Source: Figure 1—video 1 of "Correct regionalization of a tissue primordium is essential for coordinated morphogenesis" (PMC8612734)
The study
The authors use live imaging, cell segmentation and tracking to study how a flat patch of epithelium, the salivary gland placode of the Drosophila embryo, forms a tube by invaginating through a pit. They compare wild-type embryos with mutants.

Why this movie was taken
It is part of the basic description of wild-type placodes. Armadillo-YFP (greyscale) labels cell outlines. Tracked placode cells are overlaid in colour by their position at t=0: salmon/pink, near the pit (within the first 33% of the distance from the invagination point to the far placode edge); grey, far from the pit. Four single cells are highlighted: cell-01 magenta and cell-02 cyan (far group), cell-03 yellow and cell-04 green (near group). Single panel with a colour key; the paper's confocal panels have anterior left and dorsal up. Confocal z-stack, surface view. The printed clock appears to be min:s, from -27:24 to 70:47; t=0 is the frame just before the first sign of invagination. No scale bar.

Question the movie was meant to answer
How do the apical area, shape and position of cells in the two groups change over time, if at all?

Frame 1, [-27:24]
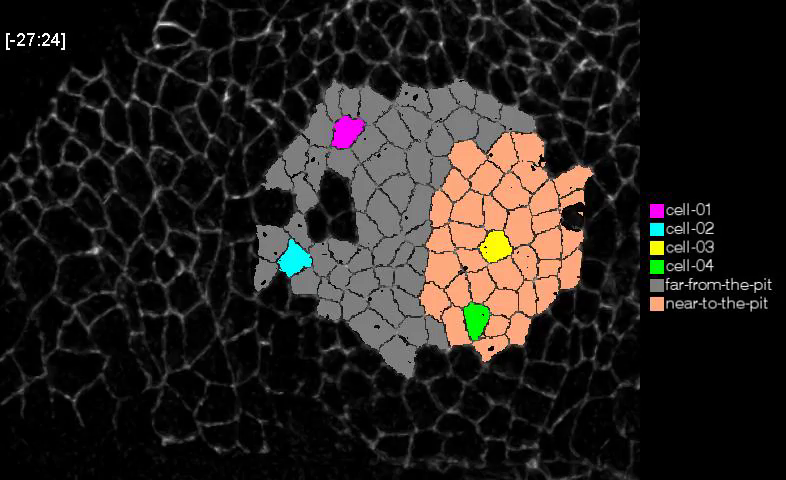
The salivary gland placode is a flat, single-layered patch of ventral epidermis that will fold inward to make a secretory tube. Adherens junctions containing Armadillo (β-catenin) join its cells near their apical surfaces, so Armadillo-YFP traces each cell's apical outline and marks where actomyosin tension can pass between neighbours. From other work, invagination starts at a pit in the dorsal-posterior part of the placode; pulsatile apical-medial myosin constricts cells there, while cells farther away intercalate and move toward the pit (PMC6089598). The movie tests how apical area, shape and position change in cells near to or far from the pit; those groups were defined at t=0 and traced back to this frame.

About 27 minutes before that reference point, the placode is still a continuous flat sheet. The near group occupies its posterior side, and its cells are mostly open polygons without a cluster of strongly constricted apices. Areas vary widely in both groups, and near apices are, if anything, slightly larger than far ones, so nothing in their geometry yet marks the future pit. Cell-03 is nearly isotropic, cell-04 somewhat elongated dorsoventrally, and cells 01 and 02 lie toward the anterior margin with comparable apices. The unfilled patches within the far group still contain cell outlines, so they are untracked cells, not holes.

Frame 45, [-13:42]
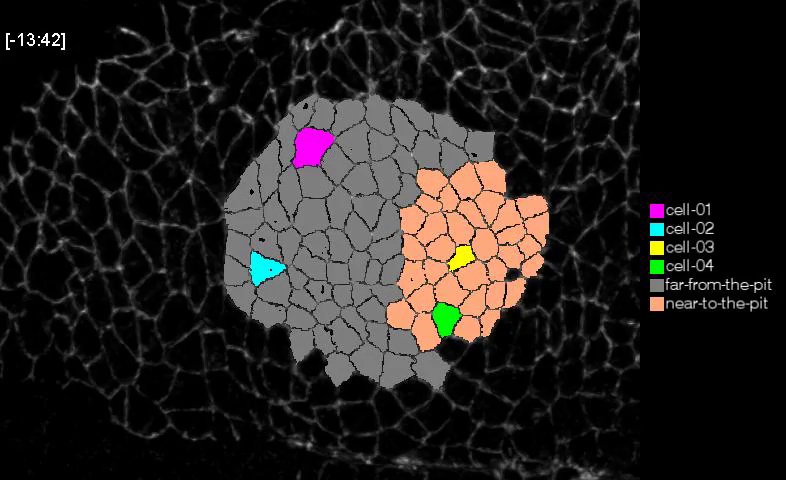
The near group is beginning to constrict its apices while the sheet is still flat. Near cells that can be followed through this interval lose a median of about 15% of their apical area, whereas far cells show no net change, so the two groups start to separate. Some cells at the near group's posterior edge lose more, and the group's smaller footprint comes mainly from this shrinkage, with little from cells dropping out of tracking.

The constriction is uneven. Cell-03 keeps a broad apex until about -16 min, then loses nearly half its area within about two minutes, an abrupt step that suits apical-medial actomyosin pulling on its Armadillo-rich junctions. Myosin is not imaged, so this is inference. Cell-04 does not shrink; it mainly loses its dorsoventral elongation. Among far cells, cell-01's apex enlarges by more than half, while cell-02 becomes wedge-shaped without clear constriction.

All four cells shift anteriorly by similar amounts, so this is whole-tissue or embryo drift, not movement toward the pit. On top of it, cells 03 and 04 draw about a sixth closer dorsoventrally, probably because they and the cells between them are narrowing.

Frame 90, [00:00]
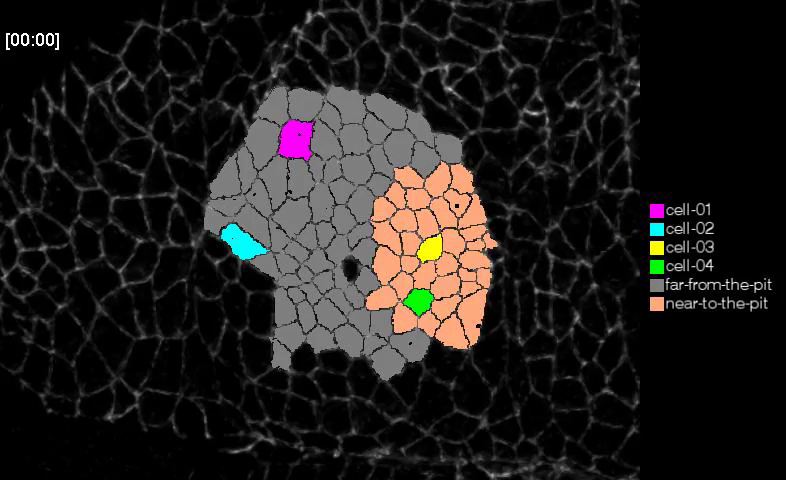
The near cells have constricted in a graded way before any pit appears, with the strongest loss at the posterior edge. Since the start, followed near cells have lost a median of about a third of their apical area, against about a sixth in far cells, which vary widely. Several cells at the near group's posterior edge are now down to between a fifth and two fifths of their starting area, so the future pit is already marked by shrinkage. Small apices also occur in the ventral-central far group, so it is the change more than size alone that marks pit cells.

Individual cells get there in steps with partial relaxation. Cell-03 stays small until about -9 min, re-expands by about half within two minutes, then shrinks again, ending at roughly two thirds of its first size. Cell-04 fluctuates and ends about a fifth smaller. Stepwise constriction driven by medial myosin pulses is known here, with cycles of about 2–3 min (PMC4064686); images 2.3 min apart cannot resolve single pulses, and myosin is not imaged.

Cell-01 fluctuates with little net change, while cell-02 stretches, tilts and enlarges by about a third. Within the drifting sheet, cells 03 and 04 draw a further sixth closer and cells 01 and 02 about a tenth, so compaction is mainly dorsoventral.

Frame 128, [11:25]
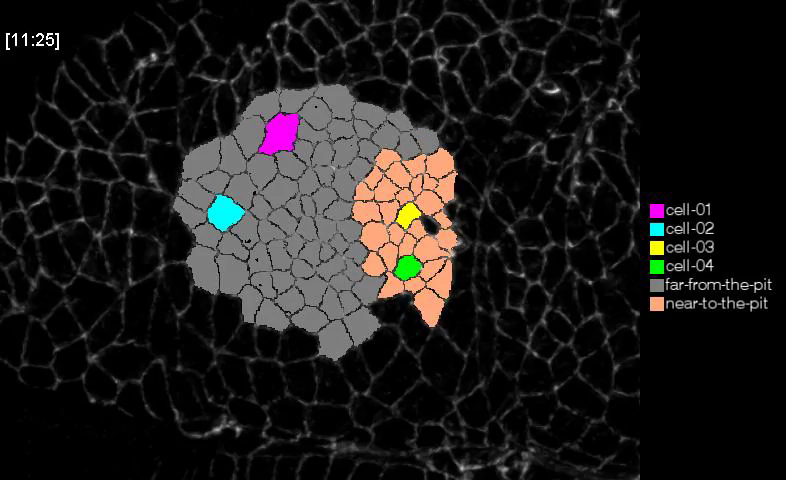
The near group is starting to invaginate from a small focus at its posterior margin, on top of constriction that continues across the group. From about 2–5 min, strong Armadillo outlines appear at the posterior edge, and by 7–9 min they form a small crowded cluster just posterior to cell-03, consistent with constricted apices packing their junctions together at the nascent pit. Several of these cells drop out of tracking, so the dark patch beside cell-03 is not the lumen.

Followed near cells lose another quarter of their apical area, most strongly next to the focus, while far cells lose about a sixth with wide scatter. Cell-03 narrows sharply by about 7 min, then partly re-expands, ending about a quarter smaller than at t=0: again a step down with relaxation. Cell-04 broadens and then ends slightly smaller. Unimaged actomyosin probably drives both.

The two marked far cells do not constrict: cell-01 fluctuates around its size, and cell-02 rounds up from its tilted wedge. Cells 02, 03 and 04 move dorsally much more than cell-01, closing the 01–02 distance by about a sixth while 02–04 stays nearly constant. The far tissue is therefore compacting mainly dorsoventrally. Far cells also lose their slight dorsoventral elongation, so cell narrowing accounts for part of it; intercalation may add the rest, though no neighbour exchange can be assigned here.

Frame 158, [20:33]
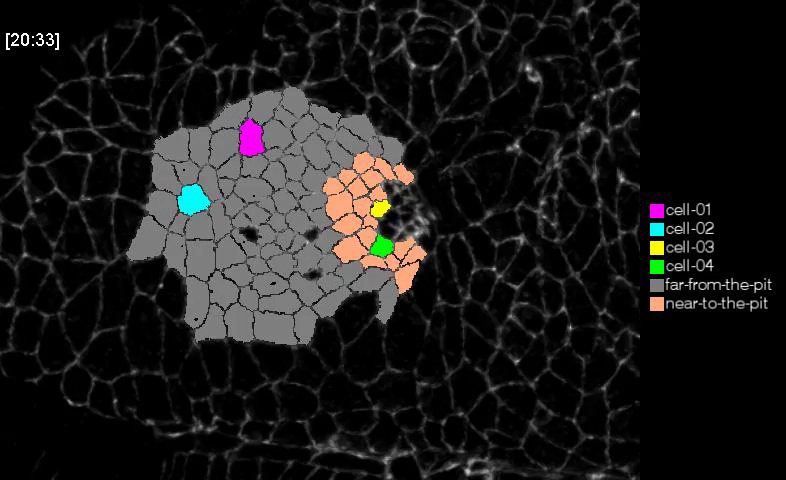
The pit has become a distinct focus of apical constriction, and the near cells now curve around it as a crescent. Between about 16 and 18 min, a packed cluster of tiny apices with strong Armadillo signal is exposed just posterior to cells 03 and 04. Tracking is lost there, but the outlines remain, so these cells have constricted and are probably tilting inward; a surface view cannot give pit depth.

The remaining near cells lose a median of more than a quarter of their area in nine minutes and, since t=0, about 40%, so their constriction is now sustained as a group. Cells 03 and 04 draw about a quarter closer by 16 min, before the cluster becomes obvious, then hold that spacing at the pit rim. Cell-03 shrinks slowly, then stretches toward the pit and ends about 40% smaller, less than half its t=0 area. Cell-04 shrinks, rebounds and shrinks again, still fluctuating about a falling size.

Far cells barely approach the pit along the anterior-posterior axis. Cell-02 dips and partly recovers, but cell-01 loses about a third of its apex by 14 min and does not regain it, so shrinkage is not exclusive to near cells. Cells 01 and 02 continue converging dorsoventrally; neighbour exchange remains unproven.

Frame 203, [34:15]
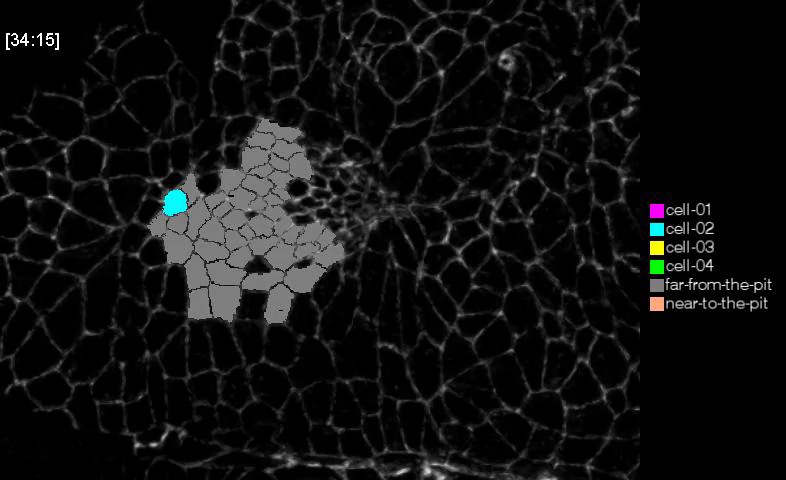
The near group has been drawn into the pit, leaving far cells at the edge of the constricted zone. Cells 03 and 04 drop out of tracking by about 23 min and the last near cell between 27 and 30 min, while small, Armadillo-rich outlines spread anteriorly through their territory. Loss of overlay alone would not prove internalisation, but this widening honeycomb suggests constricted apices tilting into the pit.

Untracked cells posterior to the pit stretch toward it, probably under tension from constriction and inward bending.

The far tissue keeps compacting dorsoventrally: cells 01 and 02 close by about a tenth by 32 min, mostly as cell-01 moves ventrally. Intercalation now contributes: just posterior to cell-02, two far cells that had been separated by a shared contact between their neighbours meet by about 25 min and stay in contact, pulling together along the dorsoventral axis. One such exchange does not give a rate.

Cell-02 drifts anteriorly with the pit, so it barely approaches it. It holds its size until about 25 min, then shrinks steadily to about two thirds, although still some distance from the constricted zone. Cell-01 also loses area and becomes contorted, then is lost alongside many marginal cells, more likely a tracking failure than entry into the pit.

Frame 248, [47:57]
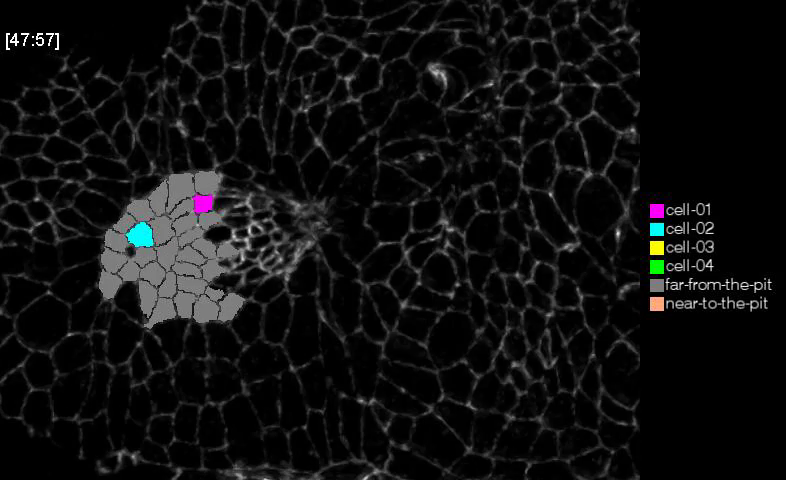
The far group is now supplying the next cells at the pit: small, Armadillo-rich outlines replace its posterior edge while the packed zone keeps roughly the same length. This suggests a moving queue, in which apices constrict and tilt inward as others arrive from the anterior side. Constriction therefore seems to depend on current closeness to the pit, not starting group. Tilted junctions may exaggerate the Armadillo signal and shrink the apparent apex.

Cell-01 reappears by about 36 min, confirming its loss was a tracking failure. Its apex nearly doubles by 43 min, then falls back by 48 min as it reaches the packed zone. Cell-02 swings up and down between successive images. Beneath these fluctuations both have shrunk: cell-01 now has about a quarter of its t=0 area and cell-02 little more than half, and neither has regained its earlier size. The late-shrinking far cells therefore also seem to step down with partial relaxation, as the near cells did earlier.

Although the field drifts anteriorly, the pit and the epidermis behind it advance faster than both cells, so the gap to the pit closes by about a quarter for each. The dorsal margin moves ventrally and dorsal epidermal cells stretch toward the placode, consistent with continued dorsoventral convergence under pull.

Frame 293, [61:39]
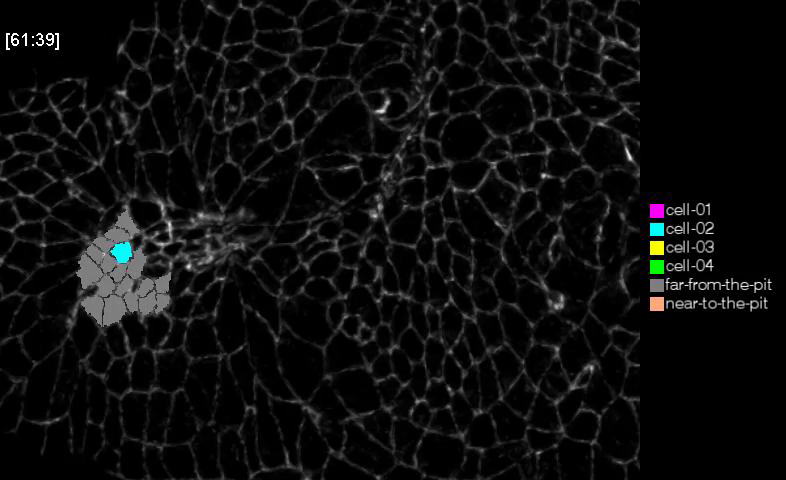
The remaining far cells are still feeding the pit, while the packed zone narrows dorsoventrally from an open honeycomb into a streaked, Armadillo-rich band. These cells are probably constricting and tilting inward as the opening closes toward a slit, although a surface view shows neither depth nor lumen. Flanking epidermal cells stretch toward the band from both sides, so the surrounding sheet is probably being pulled in to cover the shrinking placode surface. Posterior-ventral to the pit, large rounded epidermal cells present at about 55–57 min give way to clusters of much smaller cells by 62 min, as expected if they rounded up and divided.

Cell-01 deforms beside the packed zone at about 50 min and is untracked by 52 min. Small outlines then occupy its neighbourhood, so entry is likely, but held constriction cannot be tested. Many dorsal far cells lose their overlay at the same moment, too abruptly to be internalisation.

Cell-02 now clearly approaches the pit: its gap closes by about a third as the pit drifts anteriorly faster. Its apex narrows to about half by 57 min, then partly re-expands and ends roughly a third smaller, at about a third of its t=0 area. This fits a step of constriction that is only partly relaxed as the packed zone reaches its neighbours.

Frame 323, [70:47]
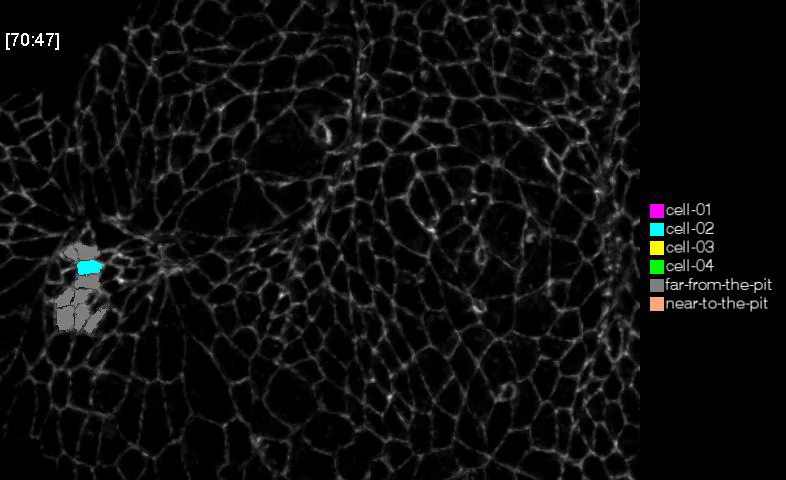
The last far cells are still at the surface as the pit closes toward them, so invagination is unfinished when the movie ends. The packed zone loses its broad streaks and becomes a short patch of small apices tapering to a narrow focus. Flanking epidermal cells fan out from that focus, probably stretched by the shrinking opening, whose depth remains unseen.

Cell-02 keeps its size until about 64 min, narrows dorsoventrally to about two thirds of its area by 68 min, then regains nearly all of it. This last dip is reversible, but cell-02 stays at about a third of its t=0 area, so its longer decline is retained. Part of that may be apparent, if its apex is tilting. It ends elongated toward the pit, as does its ventral neighbour, perhaps under pull from the pit or dorsoventral squeezing. Its gap to the focus closes by roughly a third.

Several pit-side cells lose tracking by 66 min where small outlines appear, so entry is plausible, but gaps elsewhere are tracking losses. Overall, near cells constrict first, before the pit forms, and leave first, while marked far cells fluctuate, shrink later and remain outside until the pit reaches them.

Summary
The salivary gland placode turns a flat epithelium into a tube by passing cells through a localised pit. Armadillo-rich junctions keep neighbours connected as apices constrict and tilt inward. From -27:24 to 00:00 the sheet stays flat, but near cells already lose about a third of their apical area, most at the posterior edge, by uneven steps with partial relaxation. Strong, small outlines gather at the posterior margin by about 7–9 min. By 20:33 they form a packed focus, with the remaining near cells curved around it as a crescent. All tracked near cells are gone from the surface by about 30 min, and small outlines occupy their territory. Far cells then reach the pit in turn: at 47:57 the packed zone sits at the far group's posterior edge. The placode compacts dorsoventrally, partly by cell narrowing and at least one neighbour exchange, while surrounding epidermal cells stretch toward the opening. At 70:47 a few far cells remain, so invagination is unfinished. Depth, lumen and force generation are not visible.

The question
The movie answers most of it. Area: near cells start slightly larger than far cells, shrink by a median of about a third before 00:00 and by about 40% more by 20:33; far cells lose about a sixth and then a quarter, with wide scatter. Constriction beginning before bending, strongest near the pit, agrees with other embryos (PMC6089598). Cells 03 and 04 draw together from the first interval and reach the pit rim by 20:33. The marked far cells shrink later: from t=0, cell-01 falls to about a quarter by 47:57 and cell-02 to about a third by 70:47. Shape: near cells shrink without becoming clearly more elongated as a group, whereas cell-02 ends elongated toward the pit. Position: far cells converge dorsoventrally and close on the pit mainly after about 34 min. Single pulses are not resolved at 2.3 min per image, and tilt and tracking losses make the late areas less certain.

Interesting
1. Flanking epidermal junctions converge on a focus at the posterior end of the packed zone (47:57, 70:47). The opening may close from posterior to anterior, as dorsal and ventral epidermis meet behind it. I am moderately sure of the pattern, less of the mechanism. Tracking the flanks, imaging myosin and laser-cutting junctions at the focus would test it.

2. The pit moves anteriorly faster than cell-02, especially after 34 min. The epidermis posterior to the pit advances with it, while the anterior epidermis moves much less, so far cells could be met by the pit as much as drawn toward it. The relative motion is clear, but its cause is not. Cuts posterior to the pit would help.

3. Large, rounded cells appear in the surrounding epidermis but not obviously among placode cells, and posterior-ventral to the pit they are replaced by small cells between about 55 and 62 min. They are probably dividing, whereas placode cells have stopped dividing by about the time of specification (PMC6089598). Division might supply or relax the surround; a histone marker and blocking mitosis would test it.

